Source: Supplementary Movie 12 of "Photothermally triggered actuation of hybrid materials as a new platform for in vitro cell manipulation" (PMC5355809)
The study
The authors build a culture surface of stiff polymer microplates (about 2 µm wide, 12 µm high) standing in a PNIPAAm hydrogel loaded with gold nanorods. The nanorods turn near-infrared light into heat, and the gel is temperature-sensitive (transition about 32 °C). The aim is to apply mechanical stress to chosen cells or parts of cells. The cells are mouse mesenchymal stem cells (D1 ORL UVA line), grown at 31 °C.

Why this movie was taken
It is one of several cell manipulation tests, here at a low 808 nm laser power (about 4 mW) with 30% v/v nanorod stock in the gel. In this segment the stimulus, once applied, is held rather than pulsed. The same place is imaged in two greyscale channels, each filling the frame: reflected brightfield (microplates, seen from above as rows of short bars; first frame) and epifluorescence (living cells filled with CellTracker Green CMFDA; last frame). Scale bar 10 µm. No clock is shown; the frames are labelled 2x speed, but the caption says 4x.

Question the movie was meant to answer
Do the microplates and the cells change in position or shape during the recording, and if so where, how much and how fast?

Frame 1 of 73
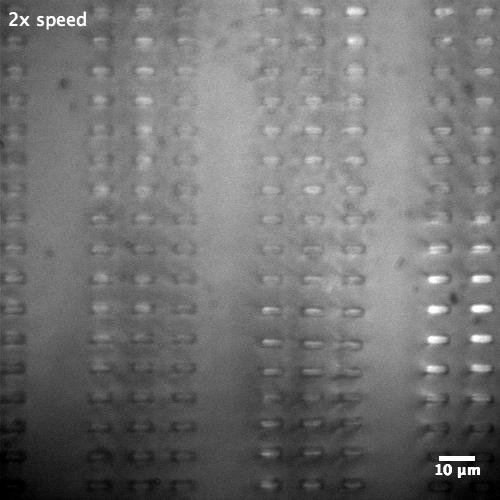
The system couples living cells to a heat-driven actuator. Mouse mesenchymal stem cells adhere to stiff microplates rooted in a PNIPAAm gel, presumably through integrin adhesions tied to contractile actomyosin. At 31 °C the gel sits just below its transition and stays hydrated. When nanorods absorb near-infrared light and warm a patch past about 32 °C, the chains should expel water and the gel contract, drawing nearby plates inward and loading the attached cells. The experiment asks whether about 4 mW, held steadily, moves plates and deforms cells, and how far and how fast.

Most plates still stand in a regular lattice of column triplets, so the gel is largely uncollapsed. The array is not wholly unstrained, however. In the lower part of the middle triplet, several rows crowd by roughly a micrometre toward a common point, and plates in the neighbouring triplet lean slightly the same way. Some of those neighbours reflect strongly, which probably reflects tilt. A single frame cannot tell whether this comes from cell traction, heating already begun, or a fixed irregularity of the array.

The unlabelled cells cannot be outlined with confidence. The mottled texture among the plates may include them, but their shape must await the CellTracker channel.

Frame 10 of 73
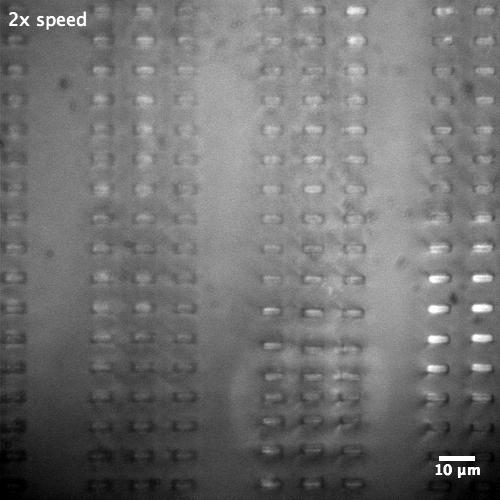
The gel has started to collapse locally, so the plates now apply an inward load to anything attached to them. After five nearly static frames, a pale patch with a brighter rim appears abruptly at frame 6 around the lower middle triplet. Its rim widens only slightly, from about 32 to 36 µm across, and fades. It marks where the gel is being heated: either scattered laser light, or warmed gel turning cloudy as the chains expel water.

The plates follow quickly, then more slowly. The row just above the centre moves about 1.3–1.5 µm inward, those below move back by about 0.5 µm, and the central row hardly moves. The closest rows are now about 6 µm apart against a pitch of roughly 8 µm, while the row gap at the upper rim has stretched to about 10 µm. Neighbouring triplets keep their spacing, so the strain is confined.

This sudden, centred onset fits photothermal contraction better than cell traction. The crowding seen earlier shares this centre, so it was probably strain left over from earlier heating. Cell deformation remains unresolved in this channel.

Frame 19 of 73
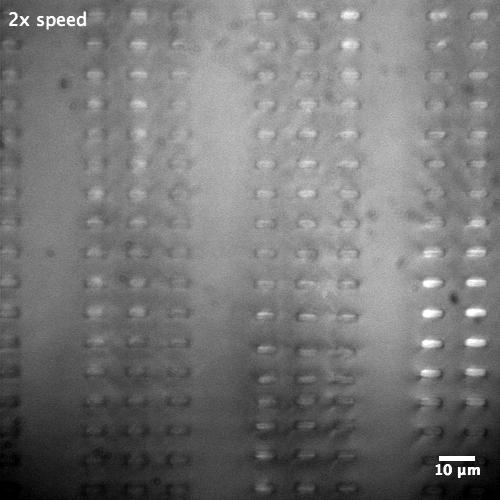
The gel collapse reaches its limit and then the gel starts to swell again, so the inward load is partly released. While the pale patch persists, the upper rows creep perhaps another 0.3–0.4 µm toward the centre. The patch then vanishes between frames 15 and 16, and over the next few frames these rows recoil by about 0.7 µm, roughly 40% of what they had moved since the start. The tightest rows remain about 6 µm apart, so the gel has not returned to its starting spacing.

Losing the patch while the plates stay clustered shows that it reports local heating rather than the collapse itself. The laser has probably been switched off, although the stimulus is described as held. In another movie of the same gel at the same power, the patch also disappears within about two frames while the plates relax over many more, as expected if the gel cools faster than it takes up water.

Late in the interval the whole array shifts about 2 µm while specks on the optics stay put, so this is sample or stage movement, not actuation. Cell shape is still unresolved.

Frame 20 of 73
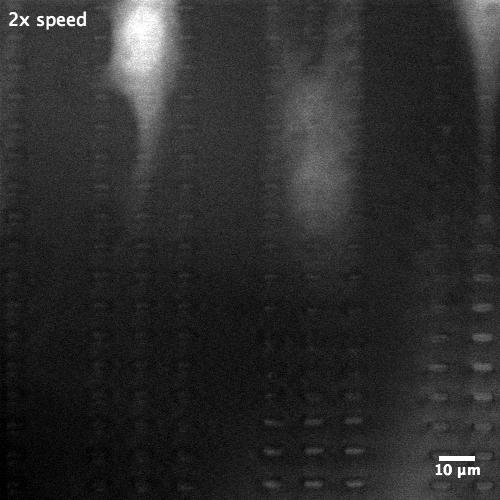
The recording switches from plates to cells here, so the living mesenchymal cells appear because of the channel change, not because they moved in. CellTracker CMFDA is cleaved and trapped inside metabolically active cells, so its retention suggests these membranes are intact. One bright cell has a thick body, about 18 µm wide, and tapers into a process running along the left triplet. A dimmer cell, probably thinner or out of focus, lies along the upper middle triplet. A third tapers along the right one. This alignment suggests the plates guide adhesion and spreading.

The gel has largely relaxed: the faintly visible plates below the centre of the lower middle triplet sit within about 0.2 µm of their arrangement at the start, and clearly farther out than in the last frame. They keep the starting crowding, about 0.8 µm inward of a regular lattice. The jump from the previous state suggests a gap between the two recordings, with the laser off. No distinct cell body covers the cluster, but any thin cell margin there would be lost in this blurred, backlit frame, so whether a cell is loaded cannot yet be judged. This frame gives only a baseline for cell shape.

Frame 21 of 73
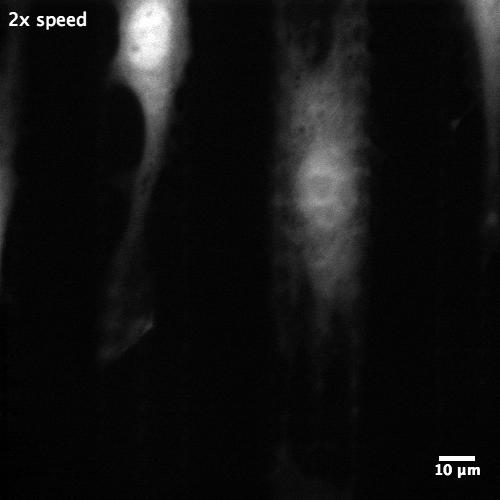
The cells have not detectably changed shape here. Coming into focus, as the brightfield light drops out, reveals parts that were already there, and the bodies share a sideways shift of about 2 µm, which fits sample movement rather than actuation. The left cell's process runs on to a thin, fan-shaped end with a bright edge, probably a lamella anchored to plates. The dimmer cell spreads flat across its whole triplet, about 25 µm wide. Its brighter centre is probably the thicker region around the nucleus, and small dark spots are probably organelles that exclude CellTracker.

Faint extensions from this cell follow the plate columns down into the actuated area. Gel contraction could therefore load its thin periphery while sparing the nuclear region, and cell traction is harder to exclude. Attachment is still a guess, because the plates are now invisible.

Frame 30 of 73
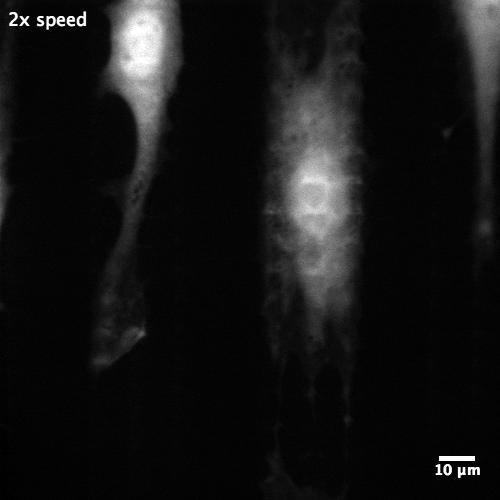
The cells carry no new load over this interval; if anything, the one over the actuated triplet is still relaxing. Sample and focus movement first displace all the cells together, with the two largest jumps, of over 2 µm each, between frames 22 and 24. Once that settles, the dim cell's lower margin drifts about 0.15 µm away from the actuated centre on the upper side and the strands below drift about 0.1 µm the other way, while the left cell stays still. That small outward recoil fits gel still swelling after earlier heating.

The sharper focus reveals how the dim cell meets the array. Bright bands cross its centre about 9 µm apart, close to the plate pitch, so they are probably cytoplasm packed between plates. The paler disc between them lies close to a plate row, so it may be cytoplasm thinned over a plate rather than the nucleus, making my earlier nuclear reading less certain.

Below, the margin forms concave arcs between three thin strands about 9 µm apart, one per plate column. Arcs like these are usually explained by tension in the cortex and in a peripheral actomyosin bundle held between adhesions (PMC8391736), so these strands probably anchor on plates in the actuated zone. The outer ones run on to a faint spread area beyond it.

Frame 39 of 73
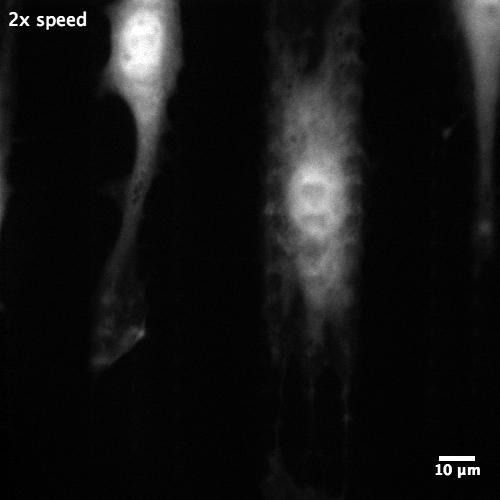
The gel contracts again and now visibly strains the dim cell. At frame 37, after holding nearly still, its concave lower margin starts moving into the actuated zone, reaching about 1.0 µm by frame 39, while the strands beyond the centre move about 0.4 µm the opposite way. Margin and strands converge on one level, and the stretch between an arc and the strand's bead has shortened by nearly a tenth. The left cell's fan stays in place to within about 0.02 µm. Opposite, centred motion like this matches how the plates moved in brightfield, so the plates are probably carrying the attached margin with them. Neither defocus nor sample drift would produce it, and active contraction of the cell would hardly start this abruptly.

The change higher up is different. The cell's bright bands fade and darker patches sharpen at the plate pitch, giving the centre a cleaner oval look, but its overall size stays within about 1 µm. The neighbouring cells show weaker plate-pitched contrast changes over the same frames, without moving. This is probably a small change in focal height relative to the plates, brought on by the heating, rather than a change in cell shape. In other movies of this system, plate-pitched bands fade in cells tens of micrometres from the heated spot, once the laser acts. The nuclear region itself shows no measurable compression.

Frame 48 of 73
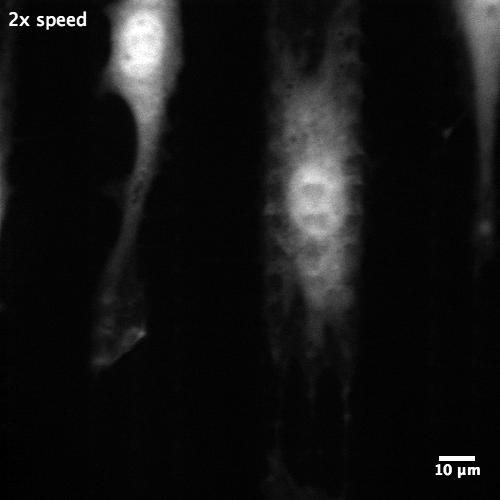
The gel goes on contracting, more slowly, and keeps straining the dim cell's periphery, as expected when heat is held and water continues to leave the network. The concave margin creeps another 0.4 µm toward the actuated centre, to about 1.4 µm in all, and the strands beyond the centre another 0.3 µm, to about 0.7 µm. The strand's bead follows by a similar amount. The segment between margin and bead is therefore squeezed further, while the lower end of the body just above the margin is drawn down, which makes it look blunter and puts it under stretch. With no plates visible, continued gel contraction remains an inference, but the displacement pattern leaves little else.

The darker patches in and below the oval lie about 8 µm apart, matching the relaxed plate pitch, and fall on the plate rows. They are therefore probably places where plates indent the cell or are seen through it, and this region shows no clear lengthwise compression.

The neighbouring cells stay in place. The slight softening of the left cell's fan edge is small enough to come from focus.

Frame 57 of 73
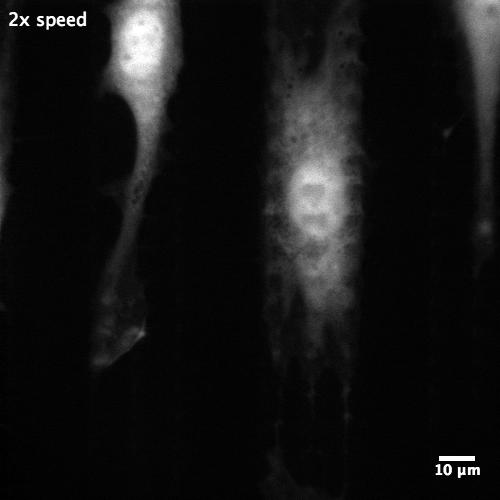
The dim cell's periphery is still being drawn slowly inward, so the gel is approaching its limit but has not stopped. The concave margin gains a further 0.15 µm or so, to about 1.5–1.6 µm, and the strands beyond the centre about 0.1 µm, to 0.75–0.8 µm. There is no recoil and no strand tears loose, so the attachments hold under a rising but decelerating load. CellTracker is still retained, so there is no evidence of membrane rupture.

The oval and its two dark patches stay in place, so the strain reaches the thin margin and not the nuclear region, which lies some 50 µm from the actuated centre. Organelle-sized dark spots grow slightly crisper in the bright left cell as well as the dim one, which points to a small focus change rather than actuation. The left cell's lamella keeps its edge and corners fixed, as expected for a cell outside the heated zone.

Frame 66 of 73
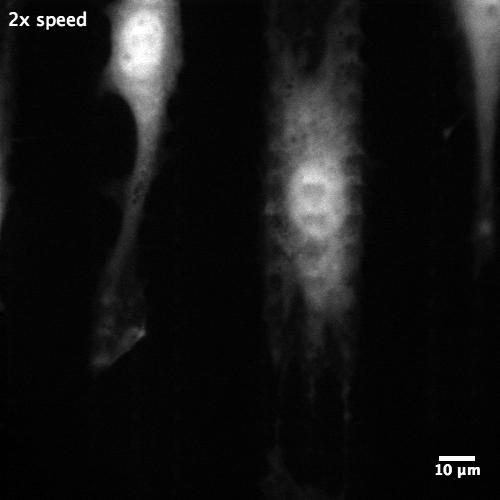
The dim cell's margin keeps creeping inward, now by only about 0.1 µm over the interval, so the gel is settling toward mechanical equilibrium under steady heating. The margin stands about 1.65–1.7 µm from where it started and the strands beyond the centre about 0.87 µm the other way. The pull on the cell is held without recoil or detachment, although neither heating nor gel state can be seen directly in this channel.

The oval and its patches stay in place; still about 8 µm apart, the patches again fit plate positions. Small triangular points along the dim cell's flank repeat at the plate pitch and are probably cytoplasm drawn toward individual plates. Organelle-sized dark spots soften slightly in both the dim and left cells, so the focal plane has probably moved a little. The neighbouring cells do not move and the left cell's lamella edge shows no change beyond this.

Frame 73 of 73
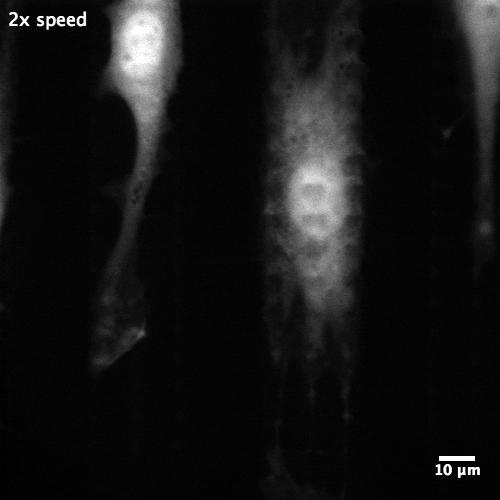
The gel has nearly stopped contracting and the dim cell ends the recording still strained. Its concave margin has moved about 1.7–1.8 µm toward the actuated centre since the onset, and the strands beyond it 0.9 µm the other way, with less than 0.1 µm of this added in the last frames. The segment between one arc and its neighbouring bead has lost about 2.6 µm of roughly 15 µm, or about a sixth, while the sheet just above the margin has been stretched. The far edge of the spread area below has also been drawn in by about 0.6 µm. CellTracker remains inside all the cells, so there is no sign of membrane rupture.

Slightly crisper patches in the oval probably reflect a small focus change. They continue at the same 8 µm spacing below the oval, which favours plate indentations over nucleoli. The left cell has a bright oval of similar size, supporting a nuclear region in both; in other work, nuclei do deform around micropillars (PMC5578258).

Overall, the cell margin moved by about as much as the plates did in brightfield, in the same converging pattern and with a fast start followed by creep, so the thin periphery was compressed by the actuator. The nuclear region and the neighbouring cells were not displaced.

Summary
Gold nanorods absorb near-infrared light and warm the PNIPAAm gel past about 32 °C. The gel then expels water and contracts, pulling in the plates rooted in it. Frame numbers serve as times, because no clock is shown and the stated playback speeds conflict.

Plates in the lower middle triplet are already slightly crowded at frame 1. Heating starts at frame 6, and by frame 10 they have jumped about 1.3–1.5 µm inward on the upper side and 0.5 µm on the lower side. They creep a little further until the heating patch vanishes after frame 15, probably because the laser goes off. They then recoil by about 0.7 µm by frame 19.

From frame 20, CellTracker shows mesenchymal cells aligned with the plate columns. The faint plates at frame 20 are almost back to their frame 1 arrangement, so the gel relaxed between the two recordings. The cells recoil very slightly outward, then hold still until frame 36. At frame 37 the thin margin and strands of the middle cell, which reach into the actuated triplet, begin to converge on its centre. They move fast for a few frames and then creep, more and more slowly, to frame 73. The cells keep their dye, and the neighbours do not move.

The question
Yes, both move. The plates move about 1–2 µm within a patch roughly 40 µm across, mostly in one fast step followed by slow creep, and partly recoil (frames 1–19).

The middle cell's periphery does much the same. Its concave lower margin moves about 0.6 µm in the first frame, 1.0 µm by frame 39, 1.4 µm by frame 48 and 1.7–1.8 µm by frame 73. Strands beyond the centre move 0.9 µm the opposite way. The segment between them shortens by about a sixth, and the sheet just above the margin is stretched. Size, place and opposite directions match the plate motion, which fits cell margin carried by attached plates and rules out drift or focus alone. The nuclear region and the neighbouring cells are not displaced. The banding in the middle cell's centre changes into dark patches at the same time, but its size is unchanged and the neighbours show weaker versions of this, so it is probably a small focus change. Plates and cells are not seen together during the step, the laser is not seen in fluorescence, and rates in seconds cannot be given.

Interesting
1. The middle cell's margin and strands are compressed while its oval centre, about 50 µm away, does not move. Strain seems to fade out within about 25 µm of the actuated centre, perhaps because plates outside the patch hold the cell. I am confident of the displacement, less of the reason. Paxillin imaging with plates and cells recorded simultaneously, and repeated heating under different parts of one cell, would test it.

2. Thin strands cross the actuated zone along the plate columns, with concave margins between them, and reach a faint spread area beyond that is itself drawn in by about 0.6 µm (frames 37–73). They could be tensed extensions of this cell, retraction fibres or contacts with another cell. Tension is likely; identity is unknown. Membrane and paxillin labels, laser cutting of a strand and myosin inhibition would discriminate.

3. The oval in the middle cell contains dark patches about 8 µm apart that fall on the plate rows (frames 57, 73). They may be a nucleus draped over plate tips and indented by them. I am moderately confident of plate indentation, less of the nucleus. Hoechst or lamin imaging in confocal stacks, before and during heating, would test both.

